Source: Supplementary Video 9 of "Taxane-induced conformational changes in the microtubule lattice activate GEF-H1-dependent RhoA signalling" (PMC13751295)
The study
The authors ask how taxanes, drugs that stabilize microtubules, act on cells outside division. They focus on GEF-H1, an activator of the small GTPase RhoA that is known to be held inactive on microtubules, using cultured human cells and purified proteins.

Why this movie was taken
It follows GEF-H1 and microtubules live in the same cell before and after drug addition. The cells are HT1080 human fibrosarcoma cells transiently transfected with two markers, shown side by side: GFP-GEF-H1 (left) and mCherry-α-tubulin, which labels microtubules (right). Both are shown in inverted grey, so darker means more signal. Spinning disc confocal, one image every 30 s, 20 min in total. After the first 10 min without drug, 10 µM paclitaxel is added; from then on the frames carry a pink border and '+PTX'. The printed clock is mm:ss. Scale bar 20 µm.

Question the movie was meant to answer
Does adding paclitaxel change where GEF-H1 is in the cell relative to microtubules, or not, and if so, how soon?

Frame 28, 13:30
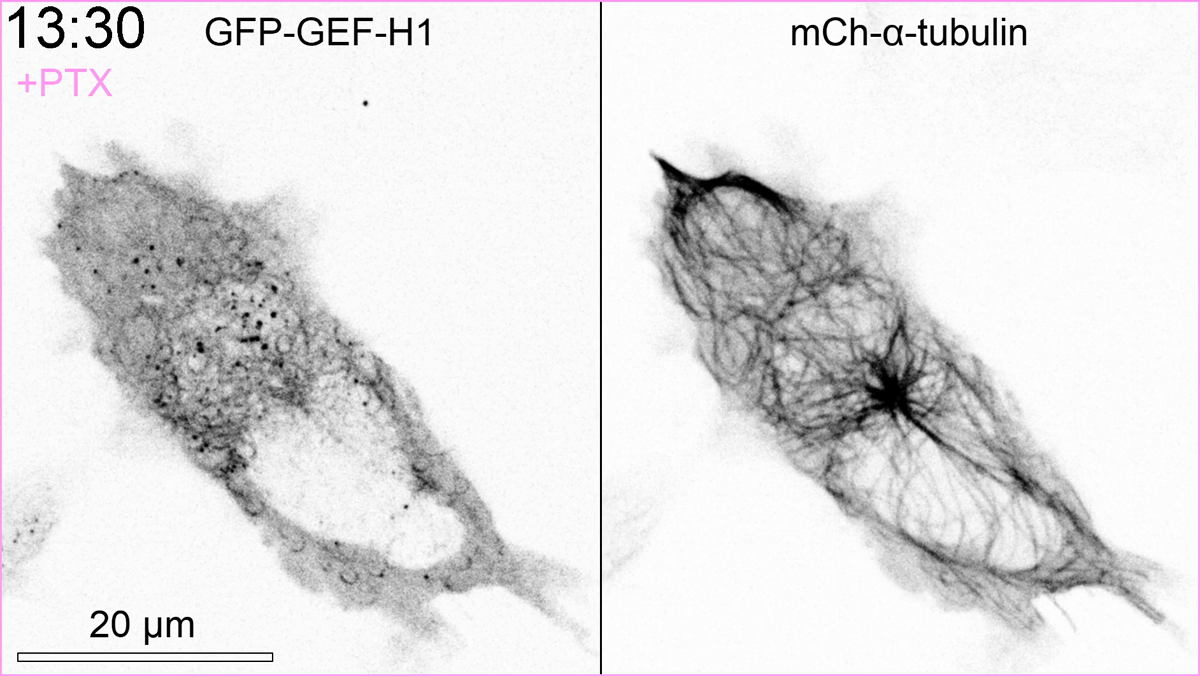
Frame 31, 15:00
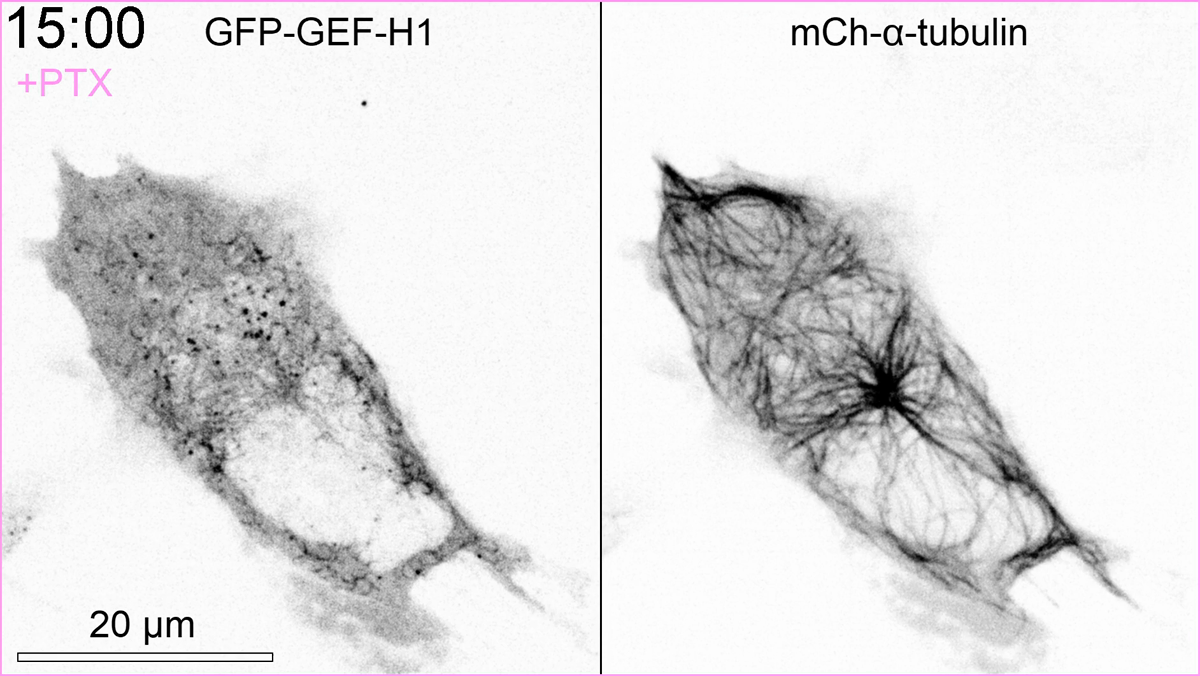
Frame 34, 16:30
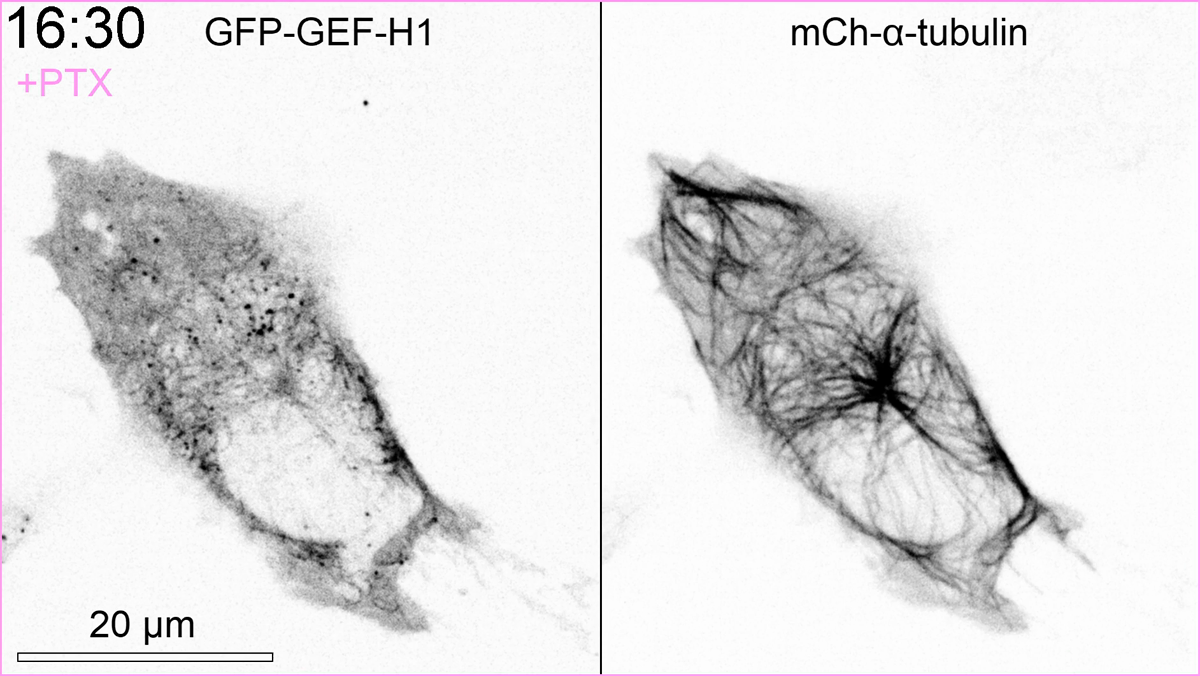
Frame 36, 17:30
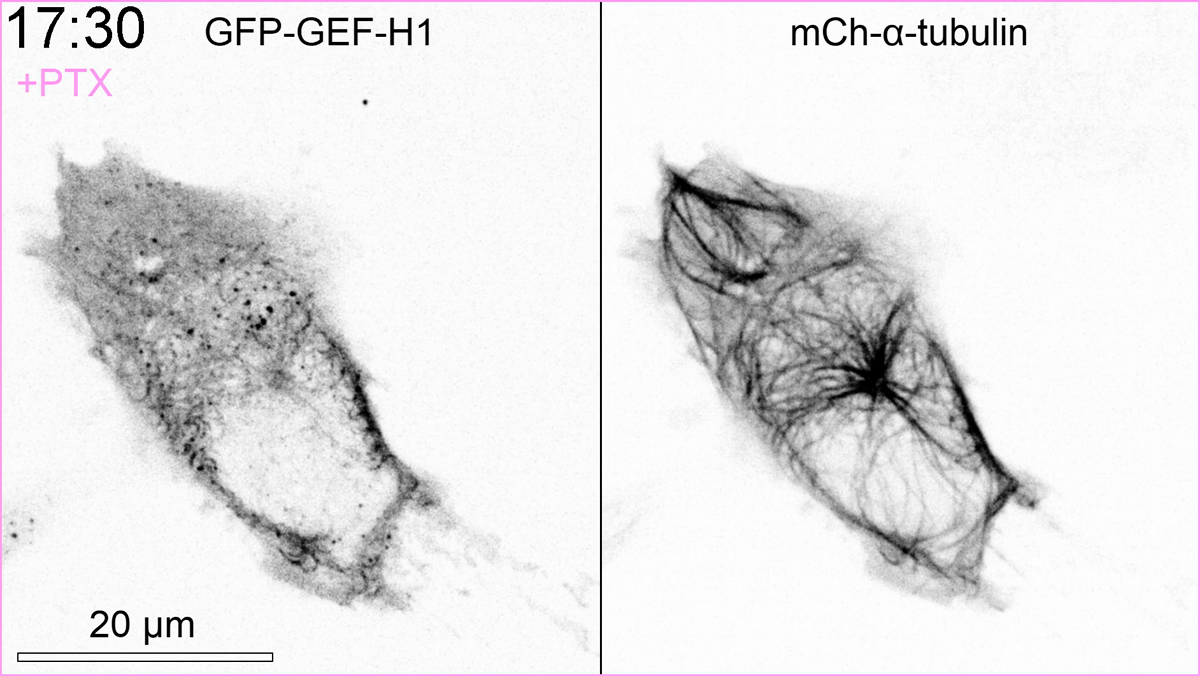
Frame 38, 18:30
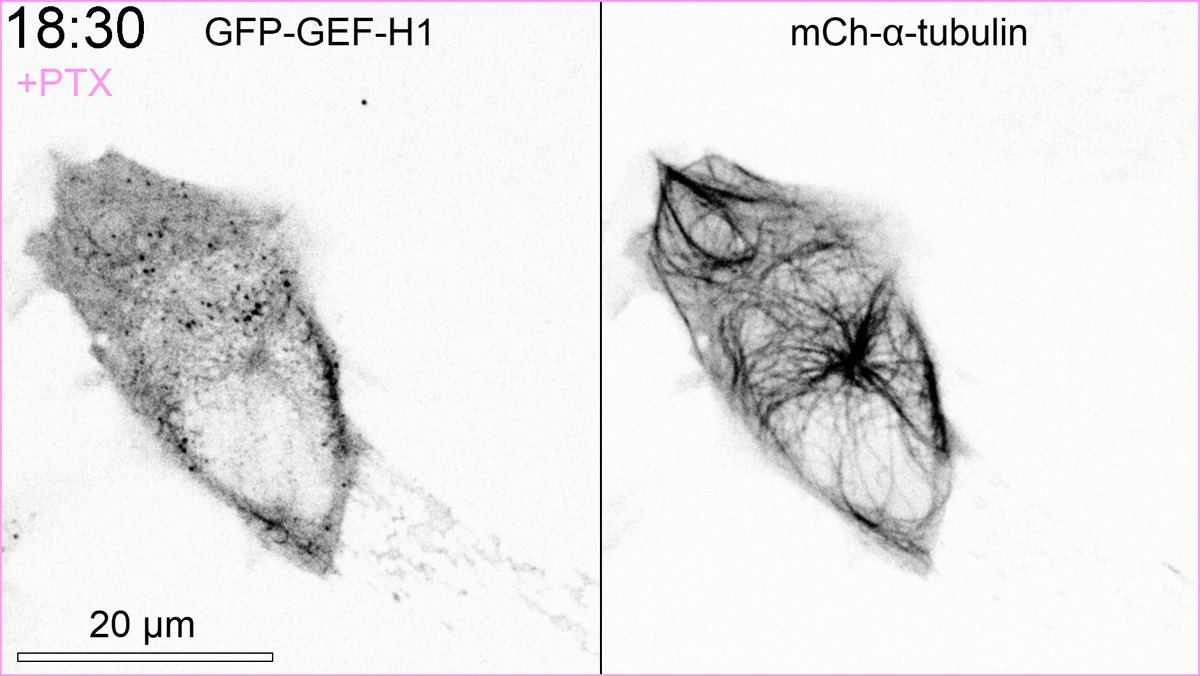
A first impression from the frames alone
GEF-H1 kept on short, curled microtubules despite saturating paclitaxel. Seen: most filaments lose GEF-H1, but short segments and curls persist along the flanks. At 17:30 and 19:30-20:00 some match tubulin loops, including a tight loop at the rear, while the much thicker aster and the narrowed-end bundles have no comparable GEF-H1. Inference: bending, damage or a different nucleotide or modification state may preserve or restore a lattice that GEF-H1 recognizes, so a mechanically shaped subset would escape the drug. Compaction also concentrates signal, so enrichment per tubulin is not proven.

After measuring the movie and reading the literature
Some microtubules keep GEF-H1 after paclitaxel
In one cell, paclitaxel strips much but not all of the signalling protein GEF-H1 from microtubules, and the remainder sits along the sides and shrinking rear on both curls and straight bundles, so bending is not shown to be the reason.

What is missing comes first: this is one HT1080 paclitaxel cell, with no lattice, volume, expression or modification readout, so no cause is tested. Nineteen of 25 scanned peer-review pages, including the relevant reply, remain unopened.

GEF-H1 activates RhoA and is held inactive on microtubules; paclitaxel expands the lattice and releases it. The first reader saw GEF-H1 left on short curls and proposed that bending protects a recognisable lattice.

The residual signal is real. Small GFP arcs and a tight rear loop are resolved. Tubulin under the most curved GFP lines beats every displaced copy in 8 of 10 post-drug frames and fails in 2. At frame 36 GFP per tubulin is 0.59 on the left flank, 0.65 on the right flank and 0.78 in the lower curl box, against 0.30 in the aster and 0.14 at the front tip. But the left flank started at 1.30 and the aster at 0.60, so both keep about half; the left flank is richer, not clearly better protected.

Curvature is not the separator. The right-flank bundle is thick and nearly straight yet strongly positive. On tubulin-defined lines, GFP correlates with curvature at -0.10 to 0.07, and the most curved bin exceeds the straightest in 3 of 10 frames. A second binning gives a slight excess in 4 of 4 post-drug and 0 of 2 pre-drug frames; U2OS gives 2 of 6. A small effect is not excluded.

Position matters more. After the first drop, rear-margin slope moves from about 0.59 to 0.71 while the front stays near 0.3 and the interior falls. This rise is modest: DMSO rear values range 0.50-0.80, rear on/off contrast does not rise, and thickening at the retracting edge could contribute. Rear microtubule pixels do exceed the diffuse plateau.

The best explanation is uneven, incomplete release of overexpressed GEF-H1 (about 50%). The source shows concentrated GEF-H1 re-compacts paclitaxel-expanded microtubules in vitro and says strong overexpression resists the drug; a reviewer raised it too. Applying that to regions inside one cell is inference, and the pre-drug map predicts later retention only weakly after control (0.22 to 0.05). Stable modified microtubules are an unlikely refuge.

The source reports HT1080 displacement without quantification and no residual pool in passages read. PMC13559774 documents incomplete release with K40R tubulin. New here is only where, in one cell, the residue sits. Verdict: observation partly confirmed, curvature reading not supported. The decisive test is raw stacks with a volume marker, across expression levels, with retraction blocked.

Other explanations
1) Thickness and compaction alone, packing freed GFP with microtubules into a narrow rear: about 22%. For: rear on/off contrast does not rise as slope does; right-flank and loop boxes are at thin edges. Against: rear microtubule pixels (90th percentile about 210) exceed the diffuse plateau (about 127); loop 193 against 76 off it; curls are resolved. Needs a cytosolic volume marker; not available.
2) Curvature or damage preserves the lattice (first reader): about 12%. For: slightly more GFP on the most curved tenth in 4 of 4 post-drug and 0 of 2 pre-drug frames; rho with GFP/tubulin positive in 8 of 10; U2OS at frame 81 rho 0.15, ratios 0.34, 0.48, 0.63 and GFP 9.1, 10.2, 10.7; doublecortin is described as curvature-sensitive. Against: effects tiny, 3 of 10 by fixed curvature bins, ratio trend present before drug, straight right-flank bundle strongly positive, U2OS 2 of 6. Needs bent microtubules with purified GEF-H1; not available.
3) GFP arcs on membranes or puncta clusters: about 5%. For: abundant round puncta; tubulin test fails in 2 of 10 frames. Against: passes in 8 of 10.
4) Stable acetylated or detyrosinated microtubules: about 4%. Against: GEF-H1 avoids acetylated and StableMARK microtubules. No stain here.
5) Bleed-through or registration: about 3%. Against: brightest tubulin has the least GFP; shift of (-1,2) px corrected.

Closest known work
Nearest: PMC13751295 (source, opened): same displacement, in vitro GEF-H1 compaction and resistance at strong overexpression. Left as new: only the uneven location within one cell.
PMC13559774 (opened in part): GFP-GEF-H1 and mCherry-tubulin in U2OS, paclitaxel 100 nM, rapid near-complete release; K40R tubulin makes it slower and less complete. Same: incomplete release documented; differs: tubulin mutant, no curls or rear pool in passages read.
PMC11471893 (opened in part): Taxol raised lattice spacing of all microtubules sampled in U2OS; no GEF-H1, curvature not found in passages.
PMC9122500 (opened in part): doublecortin favours longitudinal curvature with shorter dimer spacing, citing Ettinger 2016, not opened.
PMC10505170 (abstract only): Taxol expands some tubulin isotypes' lattices and not others.

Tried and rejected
Curvature as main predictor: rejected, small effect not excluded. GFP-defined lines give rho(curvature, GFP/tubulin) up to 0.37, but selecting by GFP favours bright GFP on dim tubulin, so not used. Pre-drug map as stable predictor: weak after control. Left flank as proportionally protected: not shown against aster. Bleed-through and misregistration rejected. A check failed and a check returned nothing; rerun as checks. DMSO mask in a check included a neighbouring cell, so it is a rough control. Single curls were not tracked.

